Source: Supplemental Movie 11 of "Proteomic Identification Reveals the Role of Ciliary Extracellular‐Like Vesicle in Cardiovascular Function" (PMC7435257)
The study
The authors list proteins from isolated primary cilia carrying these swellings, choose five membrane proteins, and lower their expression in cultured cells, zebrafish and, for two of them, mice to test what they do.

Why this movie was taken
It belongs to the zebrafish screen, in which heart function was measured for every selected gene. Seven rows are labelled Control (presumably scrambled morpholino), BMPR2A, BMPR2B (two zebrafish forms of BMPR2), TFRC, F11R, PTPR (PTPRS in the text) and PGRMC2; each named gene is knocked down by morpholino. Right: greyscale transmitted-light view of the heart region of one living fish per row. Left: a red trace of image intensity against time, drawn as the movie plays, apparently following the heartbeat. Vertical scales differ between rows, so trace heights cannot be compared directly. The time axis runs from 0 to 21 s. Fish age and a length scale are not given for this movie; the exact region measured is unsure.

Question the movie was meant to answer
Does the heartbeat, in rate, regularity or movement, differ between control fish and fish with each gene knocked down?

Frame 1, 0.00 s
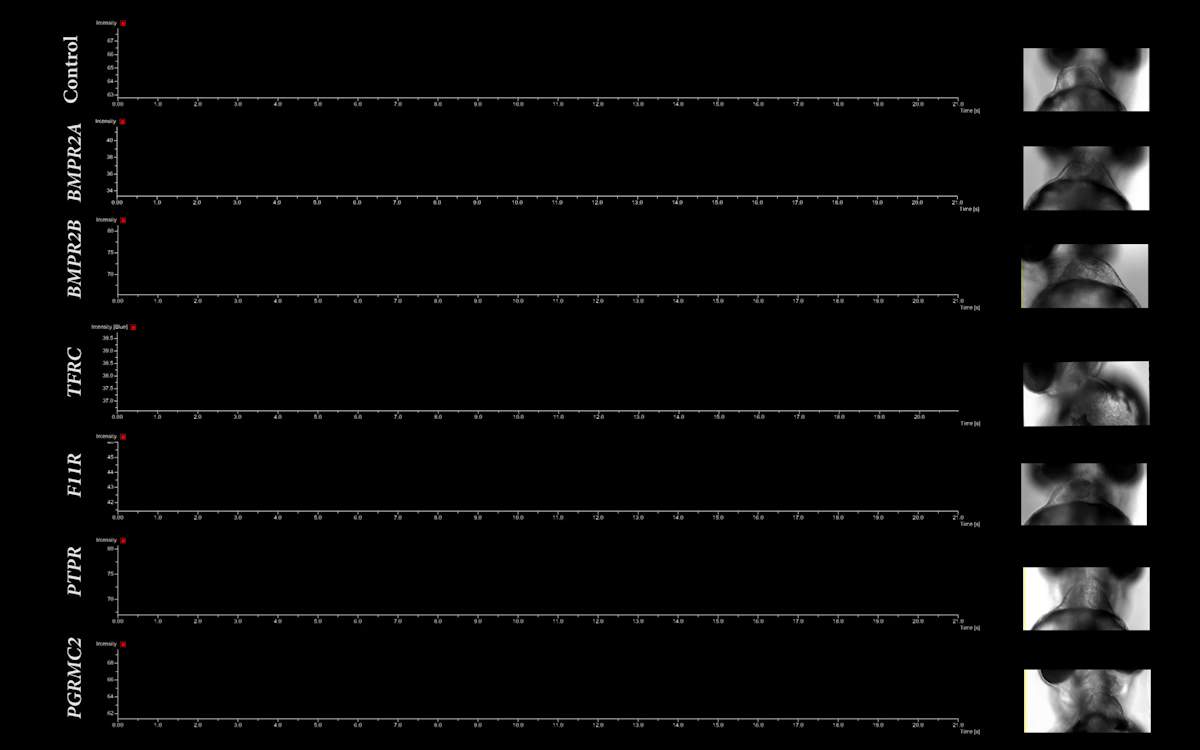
Each row shows the heart of a young zebrafish, a two-chambered pump in the pericardial cavity between head and yolk. Pacemaker cells at the venous inflow normally start each beat; excitation spreads through the atrium, pauses at the atrioventricular canal, then drives the ventricle, which ejects blood toward the gills and body. Because the tissue is transparent, moving heart walls and changing blood content alter the transmitted light, so each contraction should give an intensity swing: spacing reports rate and regularity, while height also depends on the region sampled and on optics. Fish this young get much of their oxygen by diffusion, so they can survive with a weak heart long enough to be compared.

The knockdowns test whether BMP receptors, iron uptake (TFRC), cell adhesion (F11R), phosphatase signalling (PTPR) or PGRMC2 are needed for that rhythm, either in heart muscle or indirectly through general development.

No beat has been recorded yet, and one still image cannot show contraction. In most fish the pigmented eyes flank the heart region above the domed yolk. The TFRC fish lies more obliquely, and the BMPR2B fish has a bulging body outline beside the yolk, possibly pericardial swelling, although its tilted pose could also explain this.

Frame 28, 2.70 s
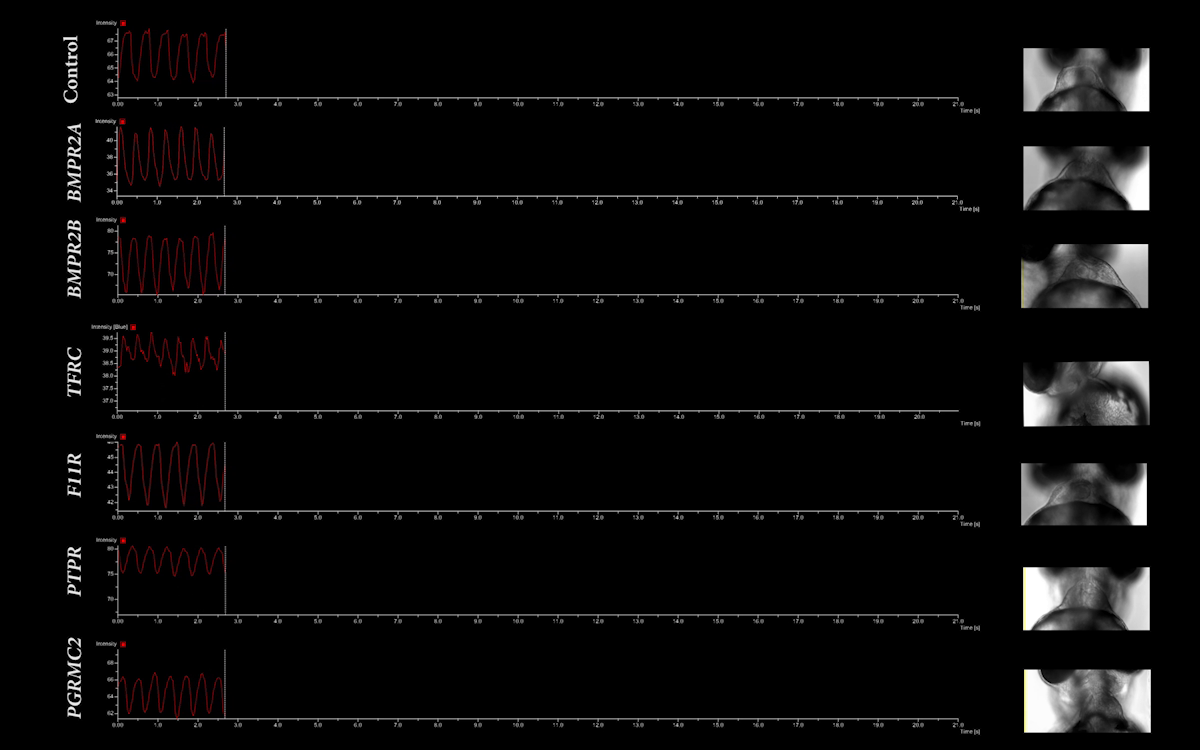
All seven hearts are beating in sustained rhythm, so none of the knockdowns has abolished pacemaking or contraction in the fish shown. In each heart view two neighbouring zones brighten and darken in turn, probably atrium and ventricle exchanging blood, and the trace keeps time with them. The control completes a cycle about every 0.47 s (near 128 beats per minute), and F11R is similar at 0.46 s. PTPR cycles about every 0.43 s, PGRMC2 every 0.40 s, BMPR2A and BMPR2B about every 0.38 s, and TFRC about every 0.35 s. Five to eight beats from one fish cannot establish a gene effect, since age and temperature also set pacemaker rate.

The TFRC heart keeps regular main peaks, but its trace carries small secondary bumps and a drifting baseline. Its swing is only about one intensity unit, against three or more in the other fish, so ordinary noise shows up easily; a mixed signal from both chambers is also possible. Poor iron uptake could leave paler red cells that absorb less light, but that is a guess. No heart clearly skips a beat.

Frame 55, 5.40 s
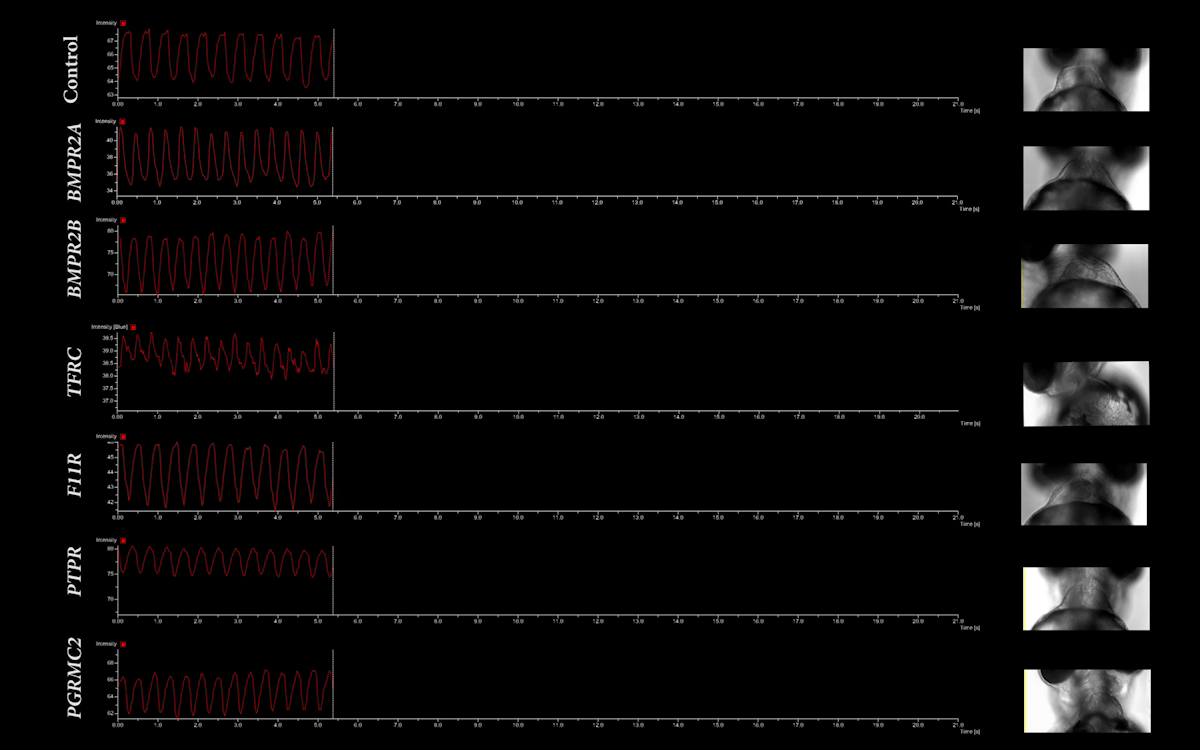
The pacemakers keep firing steadily in all seven fish, with no pause, dropped beat or doubled interval. Each heart has kept its early rate over about twice as many cycles: control and F11R near 0.46 s per beat, PTPR about 0.43 s, PGRMC2 about 0.40 s, BMPR2A and BMPR2B about 0.38 s, and TFRC about 0.34–0.35 s. The differences in rate are therefore stable within these fish, though they may still reflect age or temperature rather than the knockdown. Steady spacing argues against intermittent conduction block, at least in the region sampled.

Only the size and baseline of the swings wander. The TFRC signal sinks until about 4.3 s and partly recovers, with smaller swings around 4.6 s, yet its main peaks stay on schedule. This points to a changing optical signal, perhaps from slight movement or uneven blood content, rather than an unstable pacemaker. F11R peaks dip slightly and the PGRMC2 baseline rises, but neither shift establishes weaker or stronger contraction.

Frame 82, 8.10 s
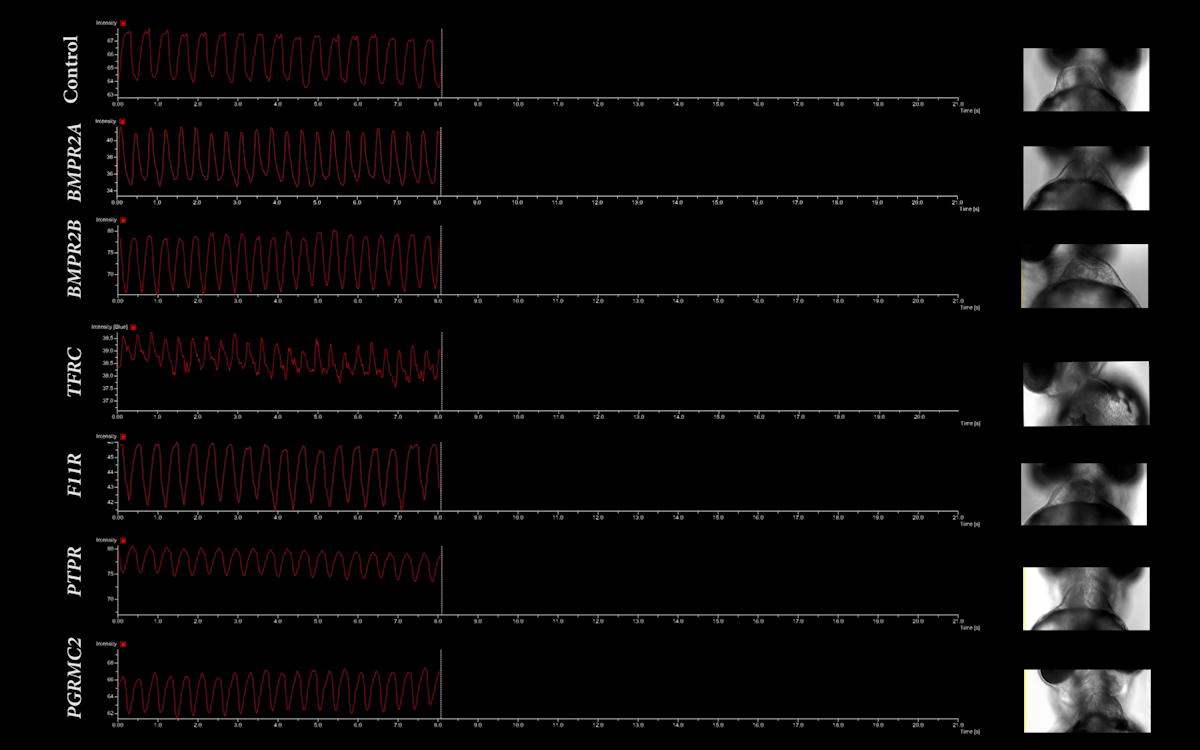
The cardiac pacemakers hold each fish's rhythm through another 2.7 s, and only F11R appears to break step. Its trace takes 0.57 s between the troughs at 7.1 and 7.7 s, against its usual 0.46 s, across one tall, broad, notched peak near 7.4 s. The beats that follow retrace the opening ones in height and depth, and the heart returns to its starting picture. The F11R recording has therefore almost certainly restarted, so the long interval is a join in the footage rather than a late beat, and the recovery of its dipped peaks says nothing about the muscle.

By now the control heart has completed about 17 cycles at roughly 130 beats per minute, the two BMPR2 hearts about 21 at near 157, and the TFRC heart about 24 at near 175. The faster hearts have not traded regularity for speed. One fish per gene still cannot separate a knockdown effect from differences in age or temperature.

The TFRC signal sinks again, with its lowest troughs near 7 s, while its main peaks stay on time. PTPR and control signals also drift down slightly. Small movements of the heart or changes in blood within the sampled region are likelier causes than a failing beat.

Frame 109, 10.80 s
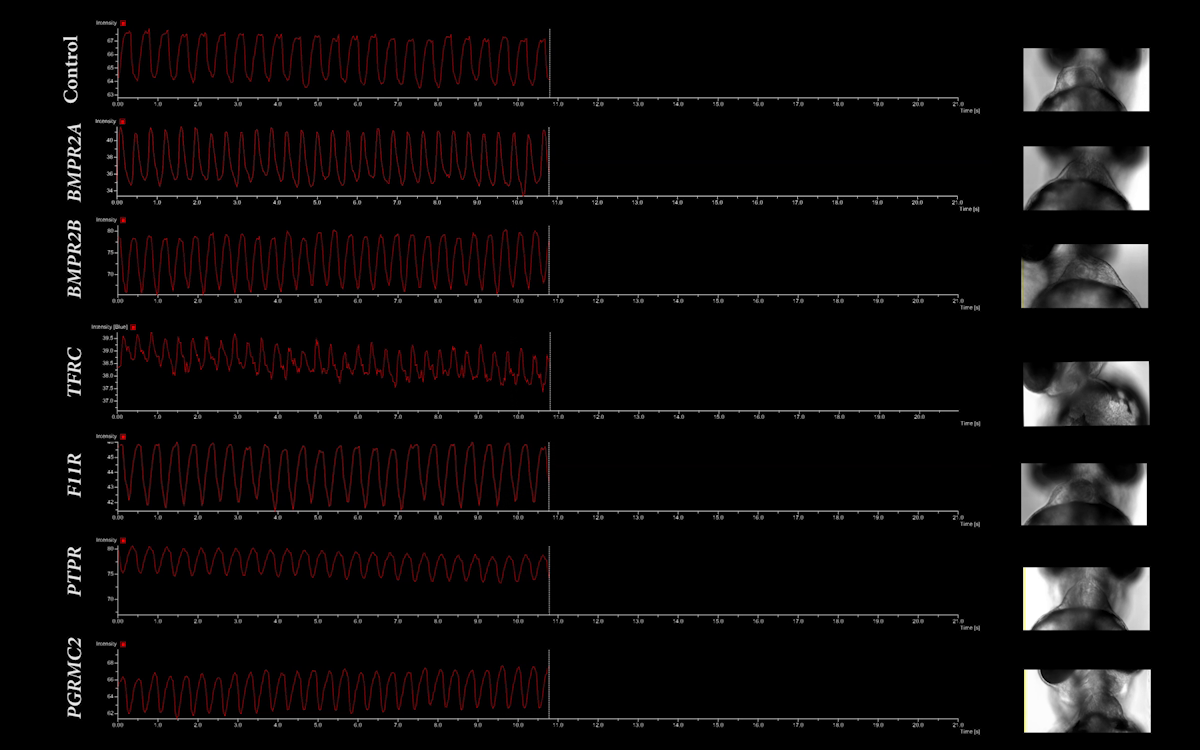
The seven hearts keep beating, with no pause or dropped beat. Excitation therefore still appears to produce a regular mechanical response on every cycle, halfway through the recording. The ranking is unchanged: control and F11R are slowest (near 130 beats per minute), PTPR and PGRMC2 are intermediate, the BMPR2 hearts are near 157 and TFRC is fastest. Some hearts are quickening slightly. The TFRC cycle has shortened from about 0.350 to 0.336 s (near 177 beats per minute), and PGRMC2 from 0.400 to about 0.385 s. Slow warming under the lamp could do this, as pacemakers fire faster when warmer, but temperature is not given. No heart slows, so these fish show no sign of fatigue or emerging arrhythmia.

The BMPR2A heart gives one deeper trough near 10.2 s, but its next peak arrives on time, so this is probably a small movement or filling change rather than a rhythm fault. The TFRC signal sinks to a new low near 10.6 s while its pacing holds. Its small bumps come at no fixed point in the cycle, which favours noise over a steady second-chamber signal. The F11R beats match those of its first seconds, as expected of repeated footage, so they add no new evidence.

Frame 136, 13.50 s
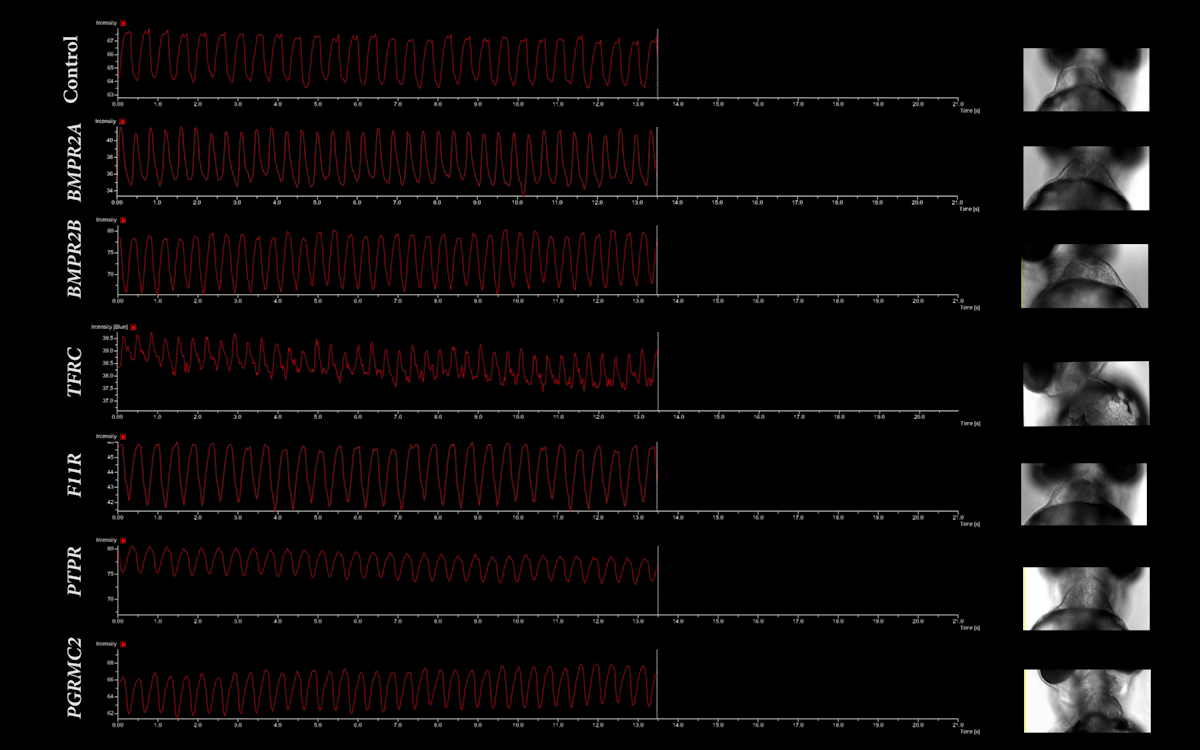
The pacemakers drive another 2.7 s of beats in every fish, with no gap or early beat. The control heart has now made about 29 cycles, the two BMPR2 hearts about 35 and the TFRC heart about 40, so the rate ranking remains stable within these individuals.

The TFRC signal stops sinking between about 11 and 13.5 s and its main peaks stay distinct, which argues against a progressively failing heart. In other work transferrin receptor 1 is needed for blood formation in the embryo (PMC10265086), so the fast rate could be a response to poor oxygen delivery, but this movie does not measure blood iron or oxygen, and age or temperature could explain it too.

The BMPR2A heart gives a shallower trough near 12.4 s, yet its following peak arrives on time, so filling or position in the sampled region probably varied, not impulse generation. The F11R troughs deepen near 11.3 and 11.8 s exactly as they did at 3.9 and 4.4 s. They are the same beats shown again, not a new change in filling.

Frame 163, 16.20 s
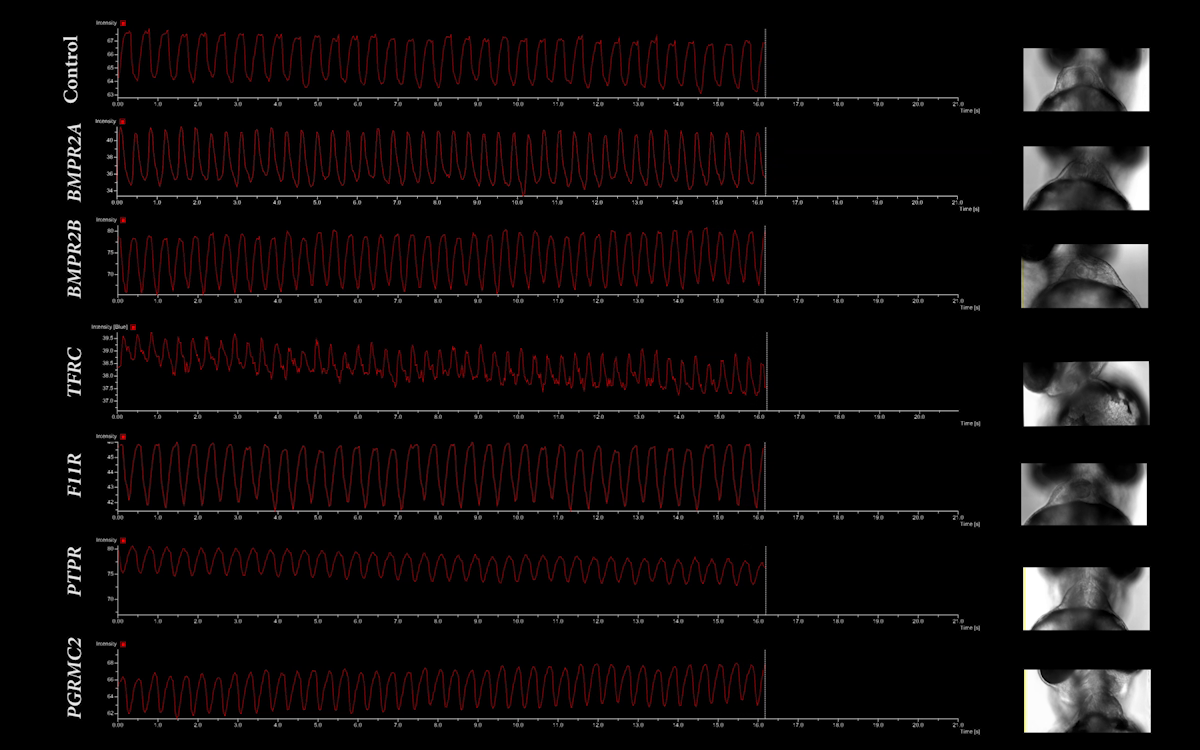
The pacemakers keep the hearts in steady rhythm through another 2.7 s. The two neighbouring zones of each heart view still alternate once per cycle with no half-rate zone, which fits one-for-one conduction from atrium to ventricle. The control heart has now made about 35 cycles, the BMPR2 hearts about 42 and the TFRC heart about 48.

The F11R trace again takes 0.57 s between troughs, from 14.5 to 15.0 s, across a tall, broad, notched peak, as it did 7.4 s earlier. Its footage has restarted a second time, so neither the long interval nor the broad peak is a change in this heart.

The TFRC signal resumes sinking, with new lows between about 14 and 16 s, while its main peaks stay on time and its bumps look less distinct. The yolk pigment in this fish has grown slowly sharper, so a gradual shift of the fish through focus probably contributes. The control's deeper trough near 14.6 s leaves its next beat on schedule.

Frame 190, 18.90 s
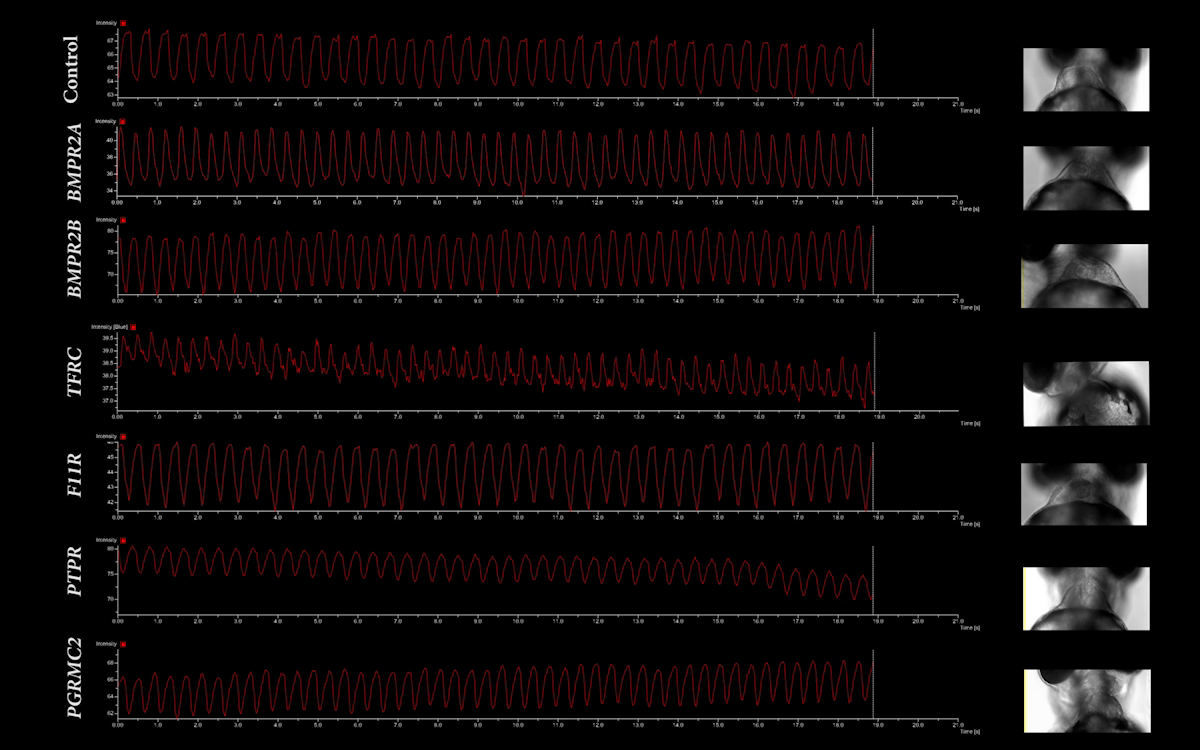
The PTPR heart keeps its pace of about 0.42 s per beat while its signal sinks faster than before. From about 16 s both peaks and troughs fall by roughly three intensity units, yet the swing between them stays about as large. A failing contraction should shrink the swing, and a failing pacemaker should stretch the spacing. The cause is probably movement, because the eyes, body wall and yolk edge of this fish shift slightly together as the signal falls, carrying different tissue into the sampled region.

The other hearts also hold their rhythm, with no dropped or early beat. The control has now made about 41 cycles, the BMPR2 hearts about 49 and TFRC about 56, so the rate ranking persists in these individuals. The TFRC heart has quickened a little further, to about 0.33 s per beat.

The control gives its deepest trough near 16.9 s, but the next beat arrives on time. The TFRC troughs reach new lows near 17 and 18.6 s, and small irregular bumps appear between some main peaks. They look more like noise than a lost or returning chamber beat.

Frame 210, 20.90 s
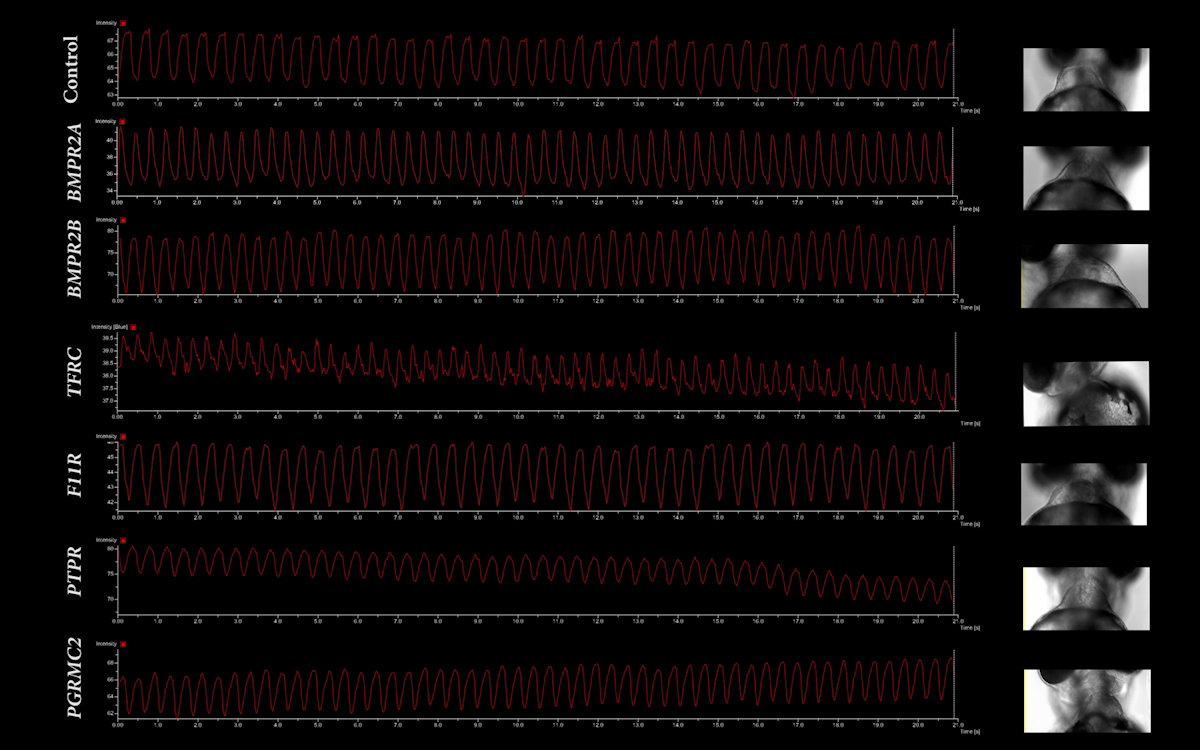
The pacemakers complete the recording without a convincing missed, early or delayed beat in any fish. Over nearly 21 s the control heart makes about 45 cycles, the BMPR2 hearts about 55 and the TFRC heart about 62, with PTPR (49) and PGRMC2 (53) in between. The visible difference is therefore in rate, not regularity. With one fish per gene, age, temperature or natural variation could explain it as well as the knockdown. The TFRC heart ends near 182 beats per minute, having begun near 174.

The BMPR2B signal drops, with one short interval near 19.2 s, and its remaining beats and heart views then match the opening ones. This footage too has almost certainly restarted, so neither the drop nor the short interval is an event in the heart.

The PTPR heart's signal sinks more slowly after its steep fall, with beats still clear and on time, which favours a limited shift in position over progressive failure. TFRC troughs reach another low near 20.6 s while its main peaks stay on schedule.

Steady beating shows that excitation and contraction persist, but it does not show normal stroke volume or valve function, which these traces cannot measure.

